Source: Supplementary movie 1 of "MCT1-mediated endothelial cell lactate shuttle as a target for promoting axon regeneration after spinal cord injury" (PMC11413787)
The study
The authors examine energy metabolism after spinal cord injury in mice and use cell cultures to test whether lactate passes between endothelial cells and neurons.

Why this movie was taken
It is one of two live recordings of mouse cortical neurons cocultured with bEnd.3 mouse brain endothelial cells. The neurons were infected with a lentivirus carrying Laconic, a FRET-based lactate sensor; its CFP/YFP ratio is the paper's readout of lactate inside the cell. Medium with 10 mM lactate was added 30 min before imaging. The single panel appears to show CFP (blue-cyan) over bright field (grey); no YFP channel is evident. Methods give a Zeiss Celldiscoverer 7 LSM 900 confocal, one image every 30 s for 30 min; the file has more distinct frames than that implies, so real time per frame is uncertain. No clock, scale bar or cell labels are visible. The caption does not say whether this field shows neurons touching bEnd.3 cells or neurons apart from them.

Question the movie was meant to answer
Does the CFP signal of sensor-carrying cells change over time, and if so in which cells and where?

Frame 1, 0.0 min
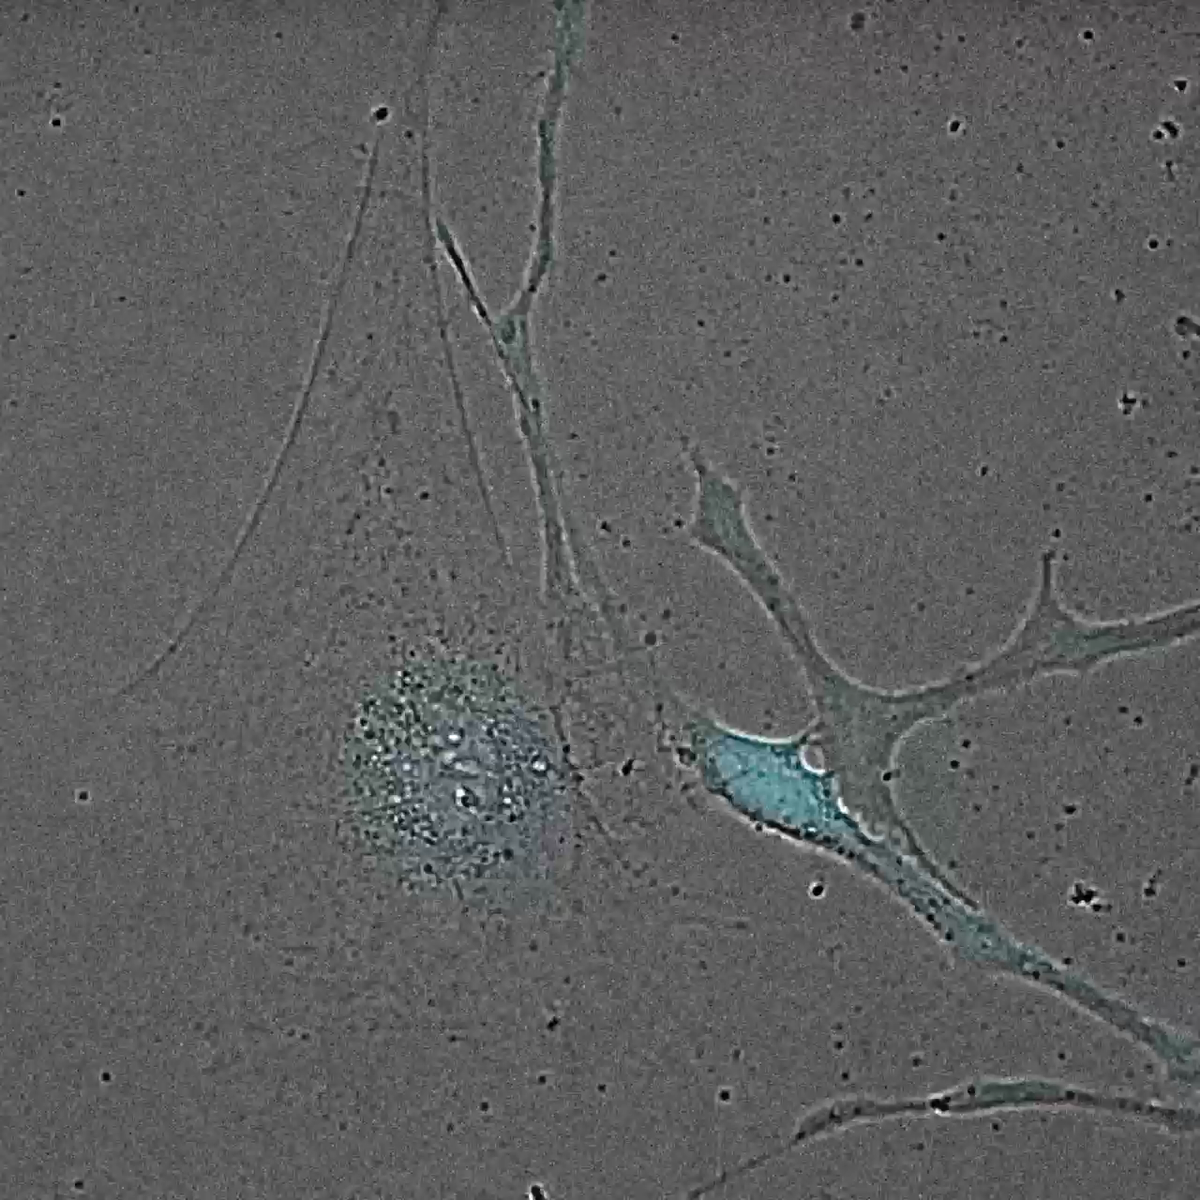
This coculture pairs cortical neurons, which burn lactate, with brain endothelial cells that may supply it. Known from other work, lactate crosses membranes with a proton through monocarboxylate transporters, down its gradient, and lactate dehydrogenase turns it into pyruvate for the mitochondria. Laconic reports the cytosolic pool: lactate binding separates its two fluorophores, so FRET falls and CFP emission rises. The experiment asks whether that pool shifts in particular cells after lactate loading.

At the start, one compact cell dominates the CFP signal. Its soma is bright and its long tapering process is dimmer, as expected for a soluble sensor in a thick cell body and a thin extension; this is probably a transduced neuron. A branched cell lies against it, and its arms and the other slender processes carry only faint signal. The broad, flat cell nearby, with a granule-filled centre around its nucleus and a very thin margin, looks more endothelial or glial, but no marker settles this. Its weak haze could be low sensor expression or autofluorescence.

The cells have already had lactate for 30 minutes, so this is not an untreated baseline. Without YFP, the bright soma cannot be read as high lactate, since sensor amount and cell thickness also set CFP brightness.

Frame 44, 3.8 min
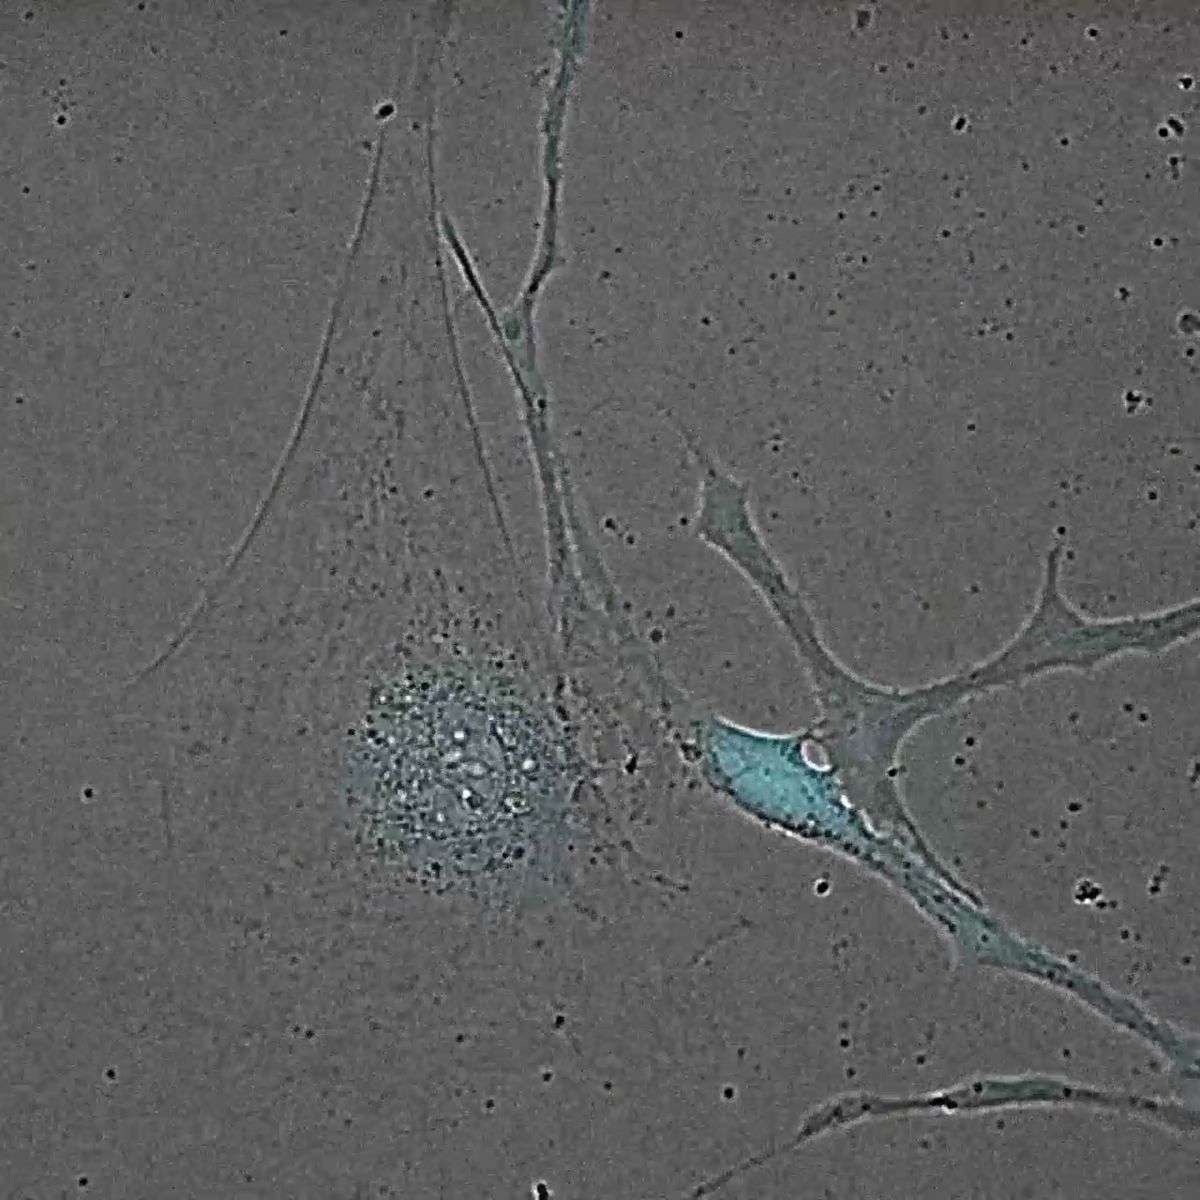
The probable neuron's sensor signal begins to drift upward: CFP in its soma is about 8% above its starting level, too small a step to read as lactate entering. With no YFP, it could equally reflect cell thickness, more sensor in the light path or lactate binding. A near-steady signal would fit a cytosol close to balance between transporter-driven uptake and lactate dehydrogenase consumption after the 30-minute load, but that is a guess. The process is too dim to show a change of this size.

What does change is the cells' mechanics and traffic. Granules around the flat cell's nucleus rearrange between frames, probably organelles moved along microtubules, so this cell is alive and active. Its thin margin facing the bright soma remodels its fine dark threads, which could be actin bundles or elongated organelles. The small gap between the soma and the branched cell stays open at about its starting size, so those two edges are not yet moving together. The flat cell's haze shows no clear trend, and no signal visibly passes between cells.

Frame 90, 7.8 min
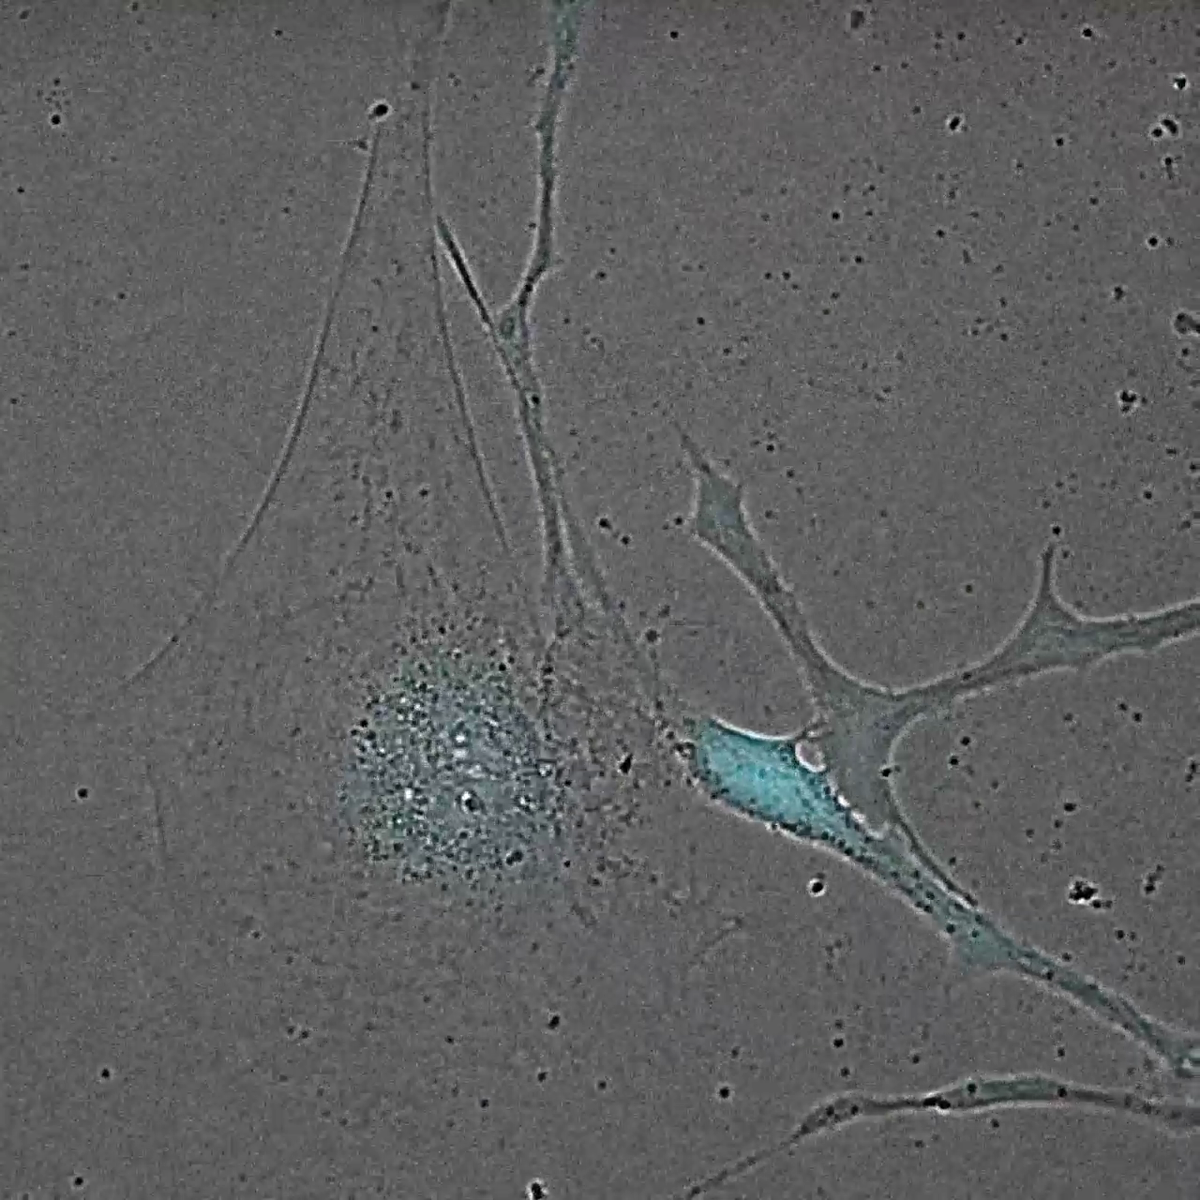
The probable neuron's soma gains CFP more clearly now: it is about 15% brighter than at 3.8 min and nearly a quarter above its start. Loose particles on the substrate stay equally sharp, so a focus drift is not the easiest explanation; a thickening soma, or more lactate bound to the sensor, would fit better. The process and the branched cell show no matching step, but they are so dim that a gain of the same proportion could be missed, so they do not decide between these. Laconic responds to lactate from 1 µM to 10 mM in other work (PMC3582500), so after a 10 mM load little response range may remain.

The flat cell remains the most dynamic. Its perinuclear granules keep reshuffling, and the short wavy threads in its margin toward the neuron shift, bend and partly give way to scattered dots. I earlier suggested actin, but their shape and movement fit mitochondria at least as well, though this is unlabelled. The neuron's own dark granules, probably vesicles or lipid droplets, still line its edges, and its contact with the branched cell persists.

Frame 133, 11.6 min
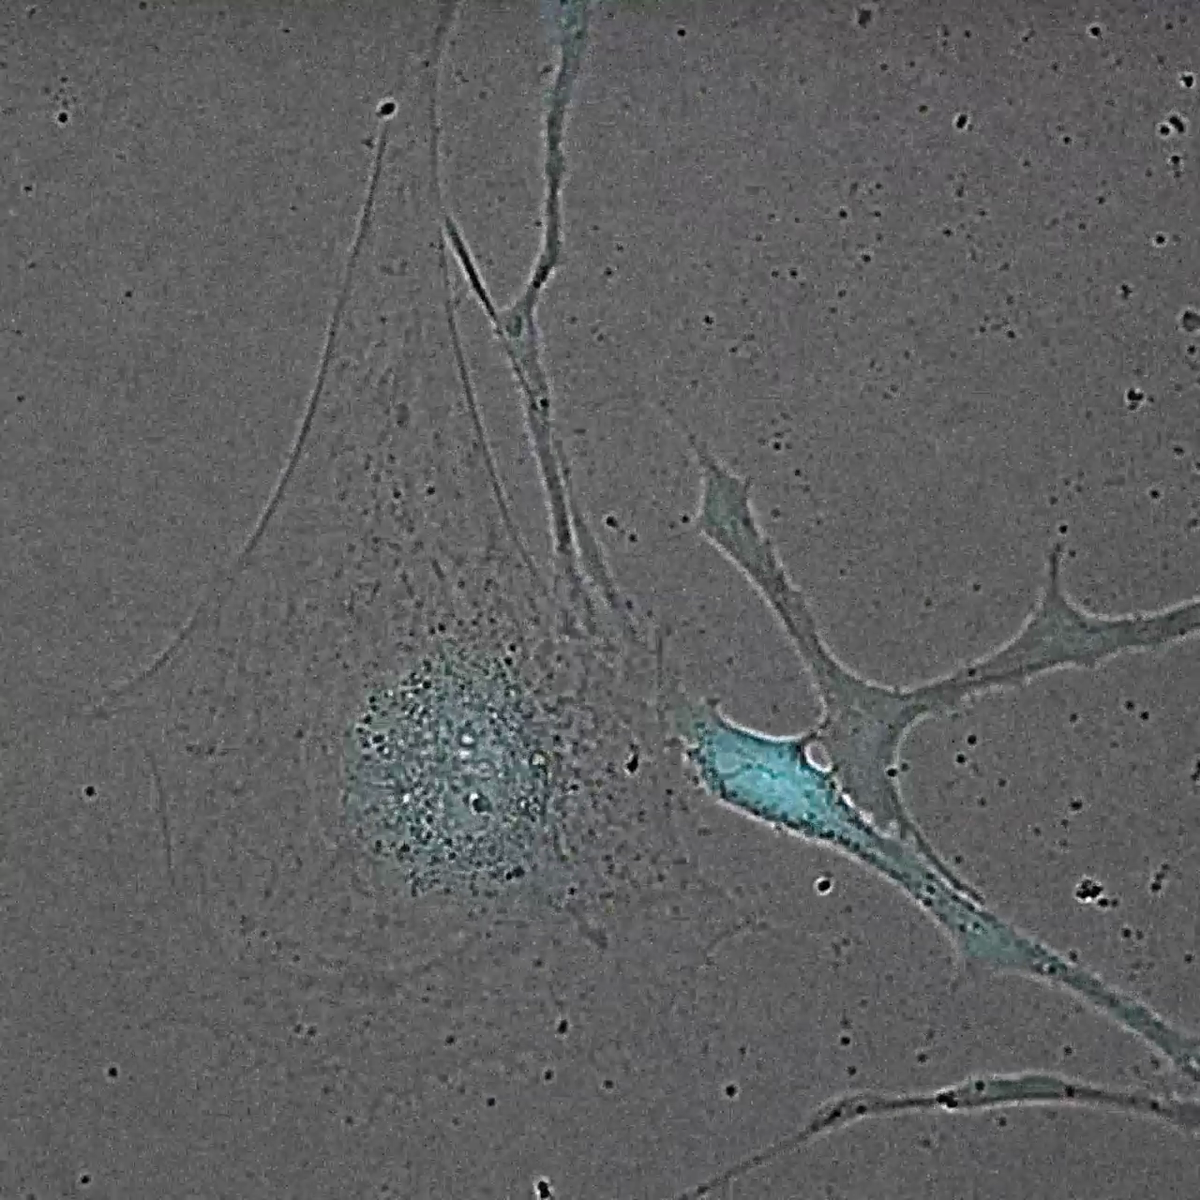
The CFP-bright cell is now remodelling its end that faces the flat cell. A faint, very thin margin already curved away from this corner at the start; from about 9.5 min it becomes more distinct, and by 11.6 min faint CFP extends past the soma's former corner. The soluble sensor probably just fills cytosol as actin pushes membrane and cell depth into this margin, so this is movement of the cell itself, not lactate or sensor passing to its neighbour. Such a motile edge also fits a glial or endothelial cell, which makes the neuronal identity less secure. A round dark body at the tip of the nearest slender process, joined to this corner by a fine thread, is gone after about 11.1 min; it may have been loose debris or a vesicle that detached.

The soma's CFP climbs further, to about a third above its start, while the dim process and branched cell show no clear matching step. A dark, curved line of granules or a nuclear border also becomes distinct inside the soma. Cell thickness remains at least as good a reading as lactate uptake.

The flat cell's dots and threads next to the bright soma become sparser, perhaps because organelles move inward or its margin withdraws, while its perinuclear granules keep reshuffling.

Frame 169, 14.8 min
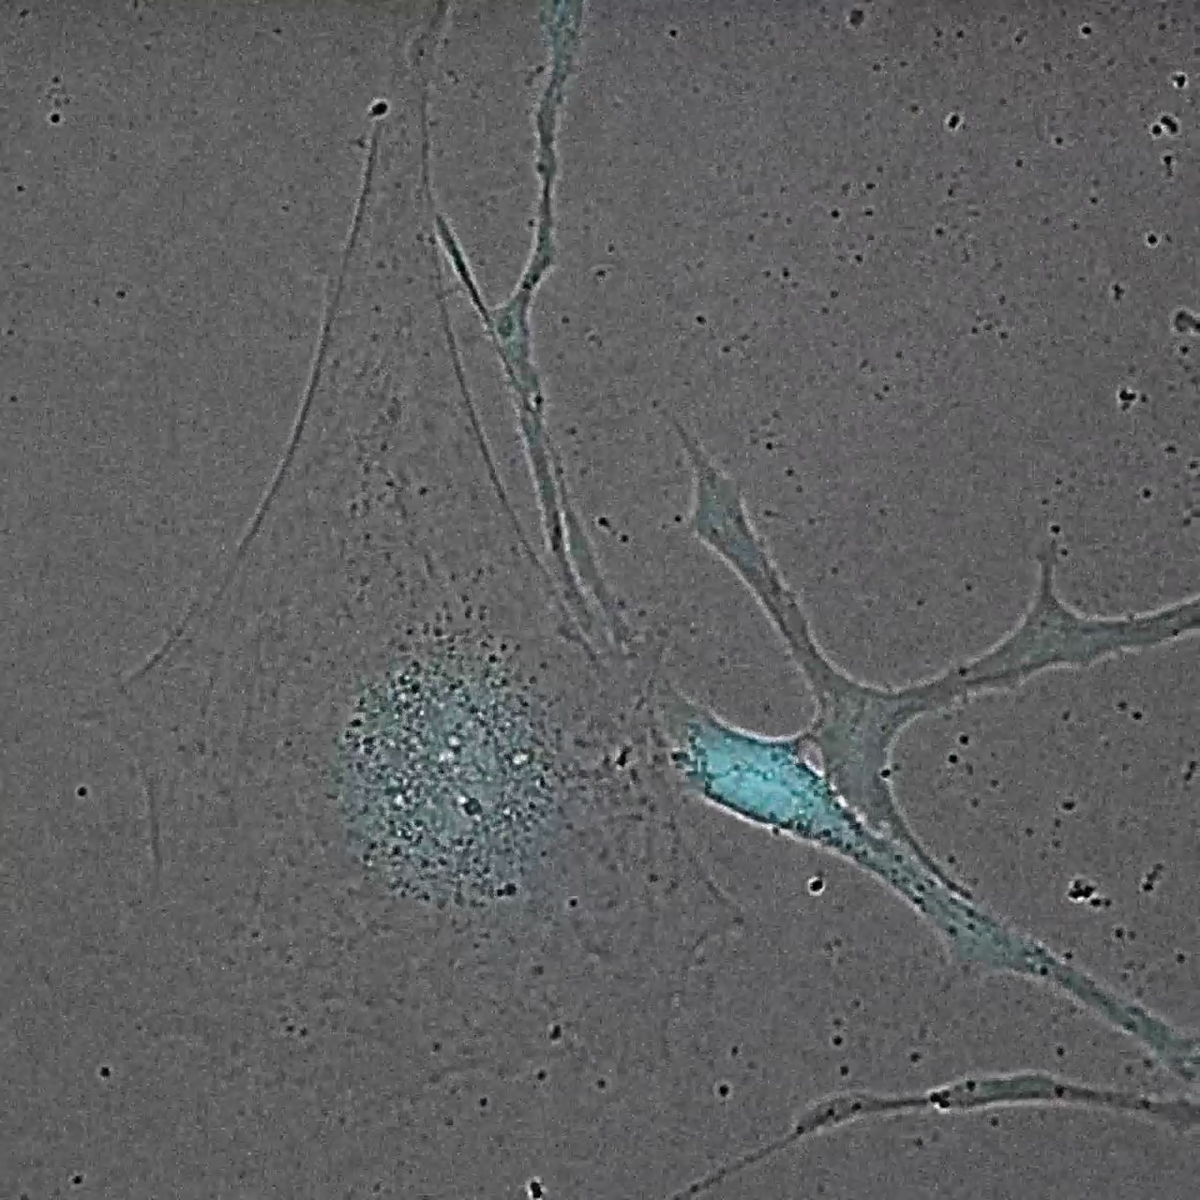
The CFP-bright cell keeps extending its end that faces the flat cell. Its thin margin there has become a veil with a distinct curved edge that now runs on smoothly from the soma's outline, while the thick soma behind it stays in place. This fits a lamella, pushed by actin, too thin for its soluble sensor to show. The gap beside the branched cell narrows, so the two cells' edges are closing on each other there, though bright field cannot show whether they form a junction.

The dark line inside the soma has broken into a row of separate dots, so I now favour granules over a nuclear border. These are probably vesicles or mitochondria being redistributed.

The flat cell reshapes both its sides. Beneath the bright soma, its margin sharpens into concave arcs that meet at a point, as the threads there thin out. Along its far side, the long free edge has bowed slowly inward at mid-length since the start while its lower end stays fixed. Both shapes fit contractile edges pulled taut between adhesion points, probably by actin and myosin. Its granules keep moving.

CFP in the soma pauses, level with 11.6 min, and no other cell shows a clear gain. Over this interval the movie shows motility rather than any lactate change.

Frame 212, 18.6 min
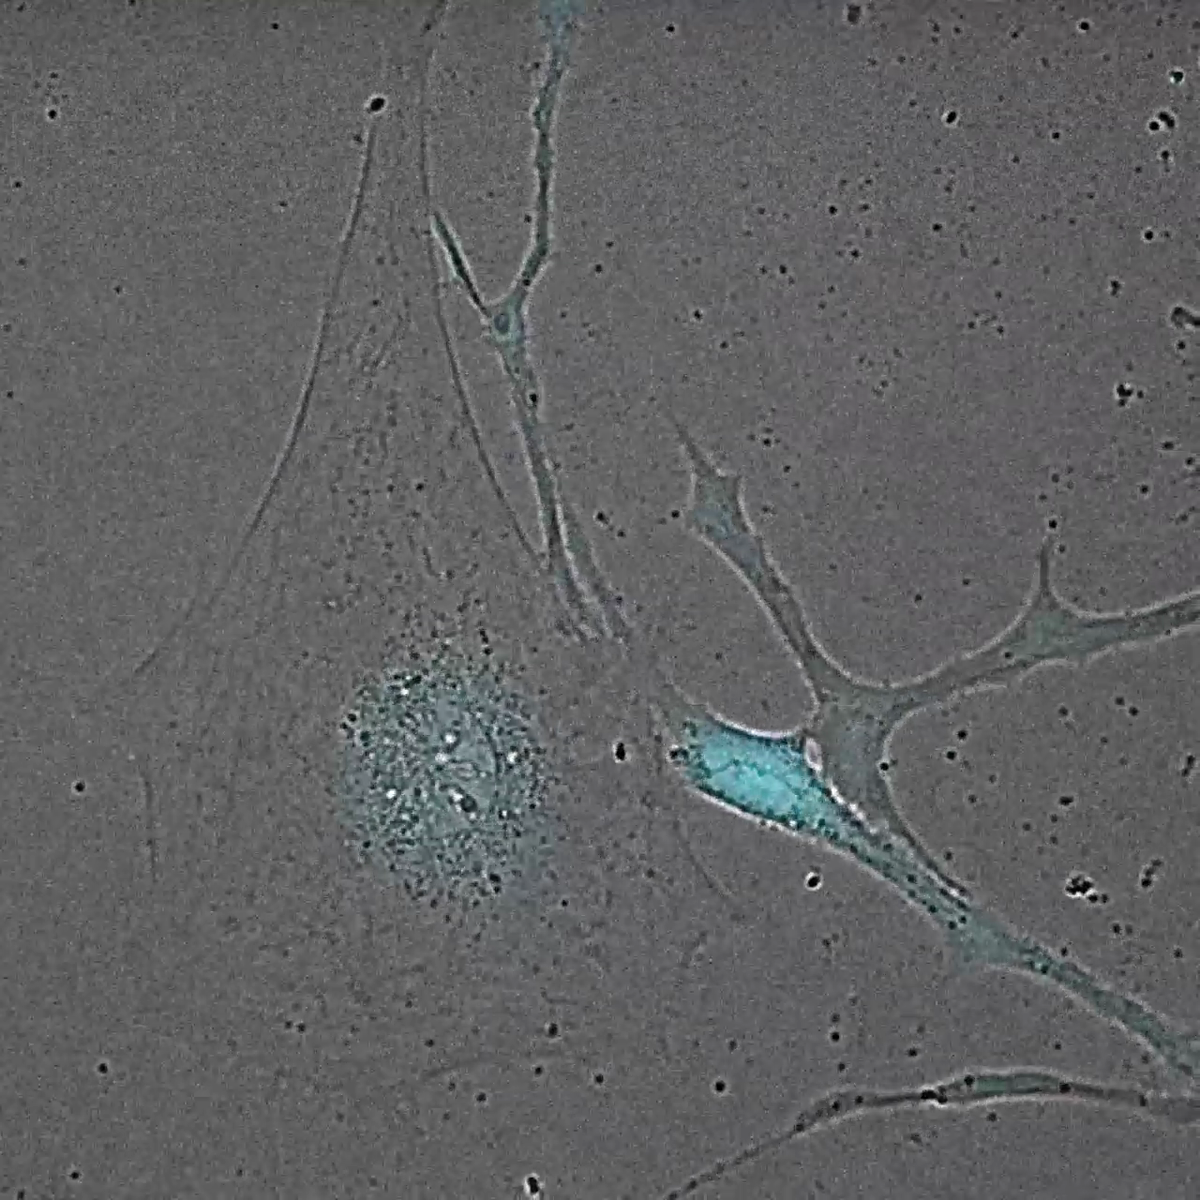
The CFP-bright cell has slowed its advance. Its thin veil toward the flat cell persists with little clear new ground, and the soma still has not followed. In other motile cells, a lamella that does not adhere firmly often pauses like this, so the cell may be probing the substrate rather than migrating. The gap beside the branched cell narrows to a slim oval but stays open, so those two edges keep closing on each other.

Inside the soma, the dark dots again form a continuous curved line in much the same place. That weakens my earlier preference for freely redistributing granules: organelles may be lining up along a nuclear border or membrane fold.

The flat cell's threads facing the soma have nearly vanished, while its perinuclear granules keep moving, still consistent with organelles withdrawing from a thinning margin. Its long far edge keeps bowing inward between fixed ends.

After its pause, CFP in the soma rises again by about 10%, to roughly one and a half times its starting level. Particles on the substrate remain equally sharp, so focus explains this poorly. Added cytosol depth as the shoulder fills toward the gap would fit, and so would more lactate on the sensor; CFP alone cannot separate them.

